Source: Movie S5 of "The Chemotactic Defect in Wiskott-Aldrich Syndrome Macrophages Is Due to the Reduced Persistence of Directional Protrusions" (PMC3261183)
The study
The authors study how Wiskott-Aldrich syndrome protein (WASp), which promotes actin assembly, contributes to the response of mouse macrophages to the chemoattractant CSF-1. They use a macrophage cell line with reduced or mutant WASp, and primary bone marrow-derived macrophages (BMMs) from wild-type and WASp−/− mice.

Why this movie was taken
It shows live WASp−/− BMMs in the micropipette assay; Movie S4 is the wild-type counterpart. Cells were deprived of CSF-1 overnight, then a micropipette filled with 10 nM CSF-1 was brought in under pressure to give a local source. Single panel, grey-scale, 20× phase objective; no fluorescent marker. According to the methods, images were taken every 5 s for 6 min (72 frames fits this), with about the first minute before the pipette was inserted. No clock, scale bar or labels are visible in the supplied frames, and the text does not say where the pipette is in the field.

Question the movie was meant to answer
How do the edges and shape of macrophages lacking WASp change over time before and after a local CSF-1 source is introduced, and where on the cell?

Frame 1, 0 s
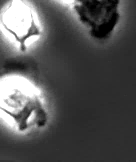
These are bone marrow-derived macrophages without WASp, starved of CSF-1 overnight. CSF-1 normally binds its receptor tyrosine kinase, and signalling through PI3K and Rho-family GTPases such as Rac and Cdc42 turns on Arp2/3-driven branched actin assembly, which pushes out ruffles and lamellipodia. In other work, WASp links Cdc42 to Arp2/3, and macrophages lacking it fail to build podosomes and chemotax poorly (PMC3037472), whereas WAVE2, downstream of Rac, drives much of the lamellipodial protrusion. The experiment therefore asks what the remaining machinery can do when CSF-1 arrives from one side: whether the edge still protrudes, and whether it does so toward the source.

At this point the cells should still be unstimulated, and they look poorly spread, without a broad, shared leading edge. Two have thick, rounded bodies that appear bright in phase. One arm of the first ends in a small fan. The second already holds a dark sheet of thin cytoplasm on the side facing the first cell, and on its other side two blunt, dark lobes with a cleft between them. A third cell, partly out of view, is phase-dark with an irregular margin and a blunt, dense end, so it is probably flatter. A single frame cannot show whether any of these edges is advancing or retracting.

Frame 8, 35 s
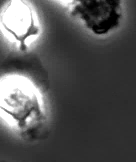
The second macrophage is already remodelling its edge although, by the protocol's timing, CSF-1 has probably not yet arrived. One of its two dark lobes fades steadily. From about 20 s a thin, dark-streaked sheet emerges beyond the cleft and pushes outward, so the cell is probably flattening thick cytoplasm into a new lamellipodium or ruffle. On its opposite side, the sheet facing the first cell widens and its rim advances around the body.

Protrusion at two separate sites suggests basal actin assembly without a single polarity axis. Since WASp is absent, Rac–WAVE2–Arp2/3 is a plausible driver.

The third cell does the reverse at its blunt end, which draws back slightly while a bright arc, perhaps a fold, appears inside it and small projections roughen its flank. The first cell barely changes. This spontaneous activity is the baseline for judging any CSF-1 response.

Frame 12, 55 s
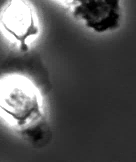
The second macrophage turns its new streaked sheet into a definite protrusion, still probably before CSF-1 arrives. The sheet's rim rounds out and advances steadily away from the body, while a phase-dense patch darkens and spreads behind it, leaving a thin margin ahead. Branched actin assembly is probably pushing that margin, with cytoplasm filling in behind or the sheet folding into a ruffle; phase contrast cannot tell these apart. Because material is gathering here, my earlier idea of thick cytoplasm simply flattening now looks incomplete. The neighbouring short lobe shrinks slightly, and the sheet facing the first cell creeps outward only a little along its side, so protrusion now favours one site.

The third cell keeps withdrawing its blunt end and one flank, and the bright arc narrows and disappears, consistent with a closing fold. Actomyosin contraction is a likely cause. The first cell stays almost unchanged apart from a slightly fuller tip on one arm. Without WASp, then, a cell can still build a local protrusion, probably without added CSF-1.

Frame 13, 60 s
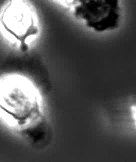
The CSF-1 source is probably just arriving, so this is effectively the last look at the cells' resting behaviour. A blurred, bright object appears abruptly in the open space beside the second macrophage, best explained by the micropipette entering above the focal plane, at the time the protocol predicts. The tip position is not yet clear, nor whether CSF-1 has reached any cell. Ligand must still spread, bind its receptor and trigger actin assembly, which in other macrophage work takes tens of seconds or more to show at the edge.

The cells accordingly show no clear response. The second macrophage keeps its rounded protrusion and dense patch, with the rim almost stationary, and the third cell's blunt end barely moves. The second cell's existing protrusion lies partly on the side of the object, so growth there alone would not prove chemotactic steering. A new protrusion on its flank directly facing the pipette would be stronger evidence.

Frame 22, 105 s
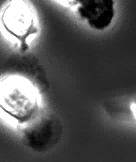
The second macrophage redirects its edge toward the pipette, the first change consistent with a CSF-1 response. Its existing protrusion starts growing sideways within about 10–15 s of the pipette appearing, then faster from about 75–80 s. The rim facing the pipette now advances about three times faster than before the pipette, while the outer end, which had led the growth, slows to about half its earlier rate or less, and a thin margin creeps up along the flank. Behind it the phase-dense patch broadens and the small neighbouring lobe is absorbed or withdrawn. CSF-1 receptor signalling through PI3K and Rac to WAVE2–Arp2/3 could drive this without WASp. The protrusion was already active, so the gradient would be biasing it rather than starting it. A change of direction is harder to explain as basal growth merely continuing, but with one cell and no buffer-only pipette, chance turning or flow from the pressurised pipette remains possible.

The same cell's sheet facing the first macrophage becomes mottled and, from about 95 s, its far corner draws back slightly, suggesting protrusion is being concentrated at one site. The third cell keeps contracting: its blunt end narrows and its ragged margin smooths. The first cell reshapes only an arm tip. The population shows no shared response yet.

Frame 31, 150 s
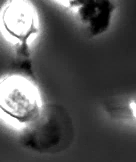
The second macrophage is polarising toward the pipette: its protrusion fans into a broad, thin lamellipodium while most of its competing sheet withdraws. The rim advances steadily toward the source until now and spreads up the pipette-facing flank, so the case for CSF-1 steering is stronger, although this growth remains continuous with the earlier protrusion. The dense patch splits, one part following the advancing margin and the other staying behind. Meanwhile the sheet facing the first cell pulls in along its flank, fastest at about 120–135 s, and condenses into a dark knot with a greyer remnant beside it, probably through actomyosin contraction or lost adhesion. The body barely moves, so this is edge polarity, not yet migration. Rac–WAVE2–Arp2/3 could sustain it without WASp.

The other cells now change too. From about 125–130 s the third cell re-extends its end as a tapered, ragged tip broadly toward the pipette's side, but it is only regaining ground it had given up before the pipette came, and its flank away from the first cell keeps withdrawing until about 145 s. That fits a mixed edge cycle as well as a CSF-1 response. The first cell's arm broadens and lengthens toward its neighbour rather than the source, so activation may be more widely shared than accurate orientation.

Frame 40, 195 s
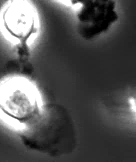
The second macrophage shifts from advancing its front to filling and broadening it. The lamellipodium's pipette-facing rim almost stalls, while its outer corner pushes out and squares off. The dense patch behind fades into an evenly grey sheet, consistent with thick cytoplasm or a ruffle flattening, and dark material remains along the margin farther from the pipette. From about 175–180 s, a faint thin sheet emerges along the flank above this front. It faces the source at a fresh site, so it strengthens the case for CSF-1-guided protrusion, although its rim is partly lost in the phase halo.

Between the two rounded cells, a second dark lobe grows beside the knot; which cell owns it is unclear. The third cell broadens its tapered tip into a blunt lobe while its opposite flank bulges, fastest after 170 s. WASp-deficient cells thus protrude vigorously, but at several sites, probably through WAVE2–Arp2/3, and still without body translocation.

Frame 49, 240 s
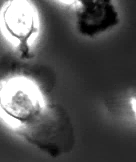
The second macrophage opens another protrusion on the half of its body nearest the pipette while its first front stalls. From about 200–210 s, a thin, rounded sheet fans out past the fading right-hand lobe and extends down the flank, probably by renewed WAVE2–Arp2/3-driven branched actin assembly. It bulges obliquely rather than straight at the source, so CSF-1 may bias protrusion without confining it to one front. The faint flank sheet that appeared between this site and the main front fades by about 235–240 s, so that source-facing protrusion lasted only about a minute and is weak evidence for guidance.

The first lamellipodium draws its source-facing rim back slightly. Its margin away from the pipette withdraws, and dark material concentrates at the outer corner, consistent with contraction or a fold. The body shifts only marginally, so clear migration is still lacking.

The first cell's arm thins but keeps its length, and a gap opens at its tip as the dark cytoplasm beyond it pales. The lobes therefore probably belong to the second cell. The third cell's lobe tip retreats a little as its interior lightens behind a dense rim, perhaps by thinning or ruffling.

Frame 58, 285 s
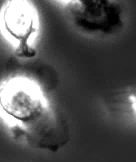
The second macrophage loses ground at its largest front while CSF-1 is presumably still present, so its protrusion toward the source is not stable. The pipette-facing rim withdraws steadily from about 240–250 s, at roughly a third to a half of the speed at which it had advanced. Dark material stays bunched at the retreating outer corner, consistent with contraction, weakened adhesion or folding. Meanwhile, its rounded upper sheet gains a clearer rim but scarcely extends after about 260 s, and a small, dark projection appears from about 255–270 s on the side away from the pipette. Actin assembly is therefore probably moving between sites, with no dominant front. The rounded body edges slowly toward the pipette's side, a small fraction of its width.

The first cell's arm spreads sideways into a foot, first on the pipette's side and later on both. The third cell's lobe draws back and flattens while thin cytoplasm emerges on one flank and the other bulges late. Without WASp, protrusion remains vigorous, but persistence looks poor; the wild-type comparison is needed to attribute this to WASp.

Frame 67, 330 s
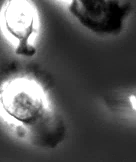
The second macrophage is now losing its thin protrusions on several sides, so actin-driven extension seems to be giving way to contraction even though CSF-1 is presumably still present. Its largest front gathers a dark patch behind the outer corner from about 290–300 s, then shortens into a dense, blunt crescent by 330 s, consistent with actomyosin contraction or folding. The upper sheet loses its rounded rim and draws back, mainly after 315 s, while the neighbouring lobe condenses into a knot. The small far-side projection shrinks to a round, fading spot, probably through retraction or lifting. Since about 200 s the rounded body has crept roughly a tenth of its visible width toward the pipette's side while the first cell stayed put, so this is not stage drift. Body and front are drawing together, as contraction between them would do.

The third cell draws in the corner of its former lobe into a smooth margin and, from about 295–300 s, sends a ragged projection from the flank away from the first cell, sideways rather than directly toward the pipette. The first cell's foot compacts and draws back a little. This asynchrony suggests each cell cycles its edge independently, with protrusions that have not become sustained migration.

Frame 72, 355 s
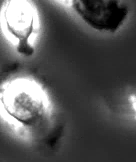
The second macrophage keeps dismantling its protrusions, so about five minutes after the pipette appeared it has no advancing front toward the presumed CSF-1 source. Its largest front shrinks from a blunt crescent to a narrow, dense strip along a nearly stationary pipette-facing rim, while the cytoplasm behind pales and the opposite margin fades. The sheet may be thinning behind a retained fold or adhesive edge; phase contrast cannot separate this from retraction. The upper sheet and far-side spot almost vanish, and one remaining lobe stretches into a wedge.

The third cell now joins the withdrawal: its smooth margin and left flank draw in, and its ragged projection shortens as the notch beside it fills into an angular edge. The first cell's foot narrows. Retraction is thus more shared than at 330 s, probably through actomyosin contraction outpacing actin assembly.

Without WASp, these cells protrude, some transiently toward the source, but none clearly migrates. Wild-type cells must show whether this is WASp-specific.

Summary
CSF-1 receptor signalling normally turns on Arp2/3-driven actin assembly at the macrophage edge, while actomyosin contraction and adhesion turnover withdraw it. These WASp-deficient cells did both, probably using Rac–WAVE2, though no molecule was visible here.

Before the pipette appeared at about 60 s, the second cell had already built a rounded protrusion (20–55 s) and the third was withdrawing. From about 75 s, the second cell's protrusion widened toward the source into a thin lamellipodium, which stopped advancing there at about 155 s. Its sheet facing the first cell withdrew from about 95 s into a knot. The third cell's tip switched from withdrawal to extension at about 125–130 s, mostly regaining lost ground. From 200–210 s the second cell reopened an upper sheet, and from about 240–250 s its main front retreated steadily, leaving a dense strip by 355 s. The first cell mostly reshaped one arm. The second cell's rounded body crept about a tenth of its visible width toward the pipette's side after about 200 s while the first cell stayed put, so this was not drift, but no cell clearly migrated.

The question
The movie answers this partly. Edges were active before CSF-1 (0 and 60 s). Afterwards, the second cell's pipette-facing rim advanced about three times faster than before, while the outer end of the same protrusion slowed, consistent with local CSF-1 redirecting growth. However, the protrusion already existed, other sites also extended, and the gain did not last (285 and 355 s). The third cell extended broadly toward the pipette's side, then sideways, and the first showed little orientation.

The wild-type counterpart shows mainly one cell. Its broad sheet was almost still before the pipette, began advancing toward it about 15–30 s afterwards with strong ruffling, reached the pipette's outline by about 265–285 s and had not withdrawn at the end. The contrast lies more in persistence than in the ability to protrude, in line with a proposed role of WASp in persistent protrusion (PMC3037472). But that cell began well spread, so one cell of each kind cannot attribute the difference to WASp. Three mutant cells, two partly outside the view, no buffer-only pipette and an unmeasured gradient cannot establish chemotactic steering either.

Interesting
1. The second cell's two sheets partly alternated: the upper one withdrew (95–140 s) as the main front grew, then returned from about 205 s after that front had stalled. They may compete for actin, active Rac or membrane. Yet both widened together before 75 s and both shrank after 315 s, so confidence is low to moderate for the pattern and low for the cause. Imaging Rac activity and membrane tension in many cells would test it.

2. The largest front grew from a site active before the pipette appeared, and its fastest growth then turned toward the source. CSF-1 may redirect existing protrusions rather than choose new sites. Confidence is low to moderate; placing the pipette opposite an active edge, with buffer-only controls, would test it.

3. The second cell's body crept toward the pipette's side mainly while its front was stalled or retreating. Contraction may draw front and body together, so that a poorly held front gives way as the body advances. Confidence is moderate for the movement, low for the cause. Traction and adhesion imaging during retreat, in cells with and without WASp, would test it.

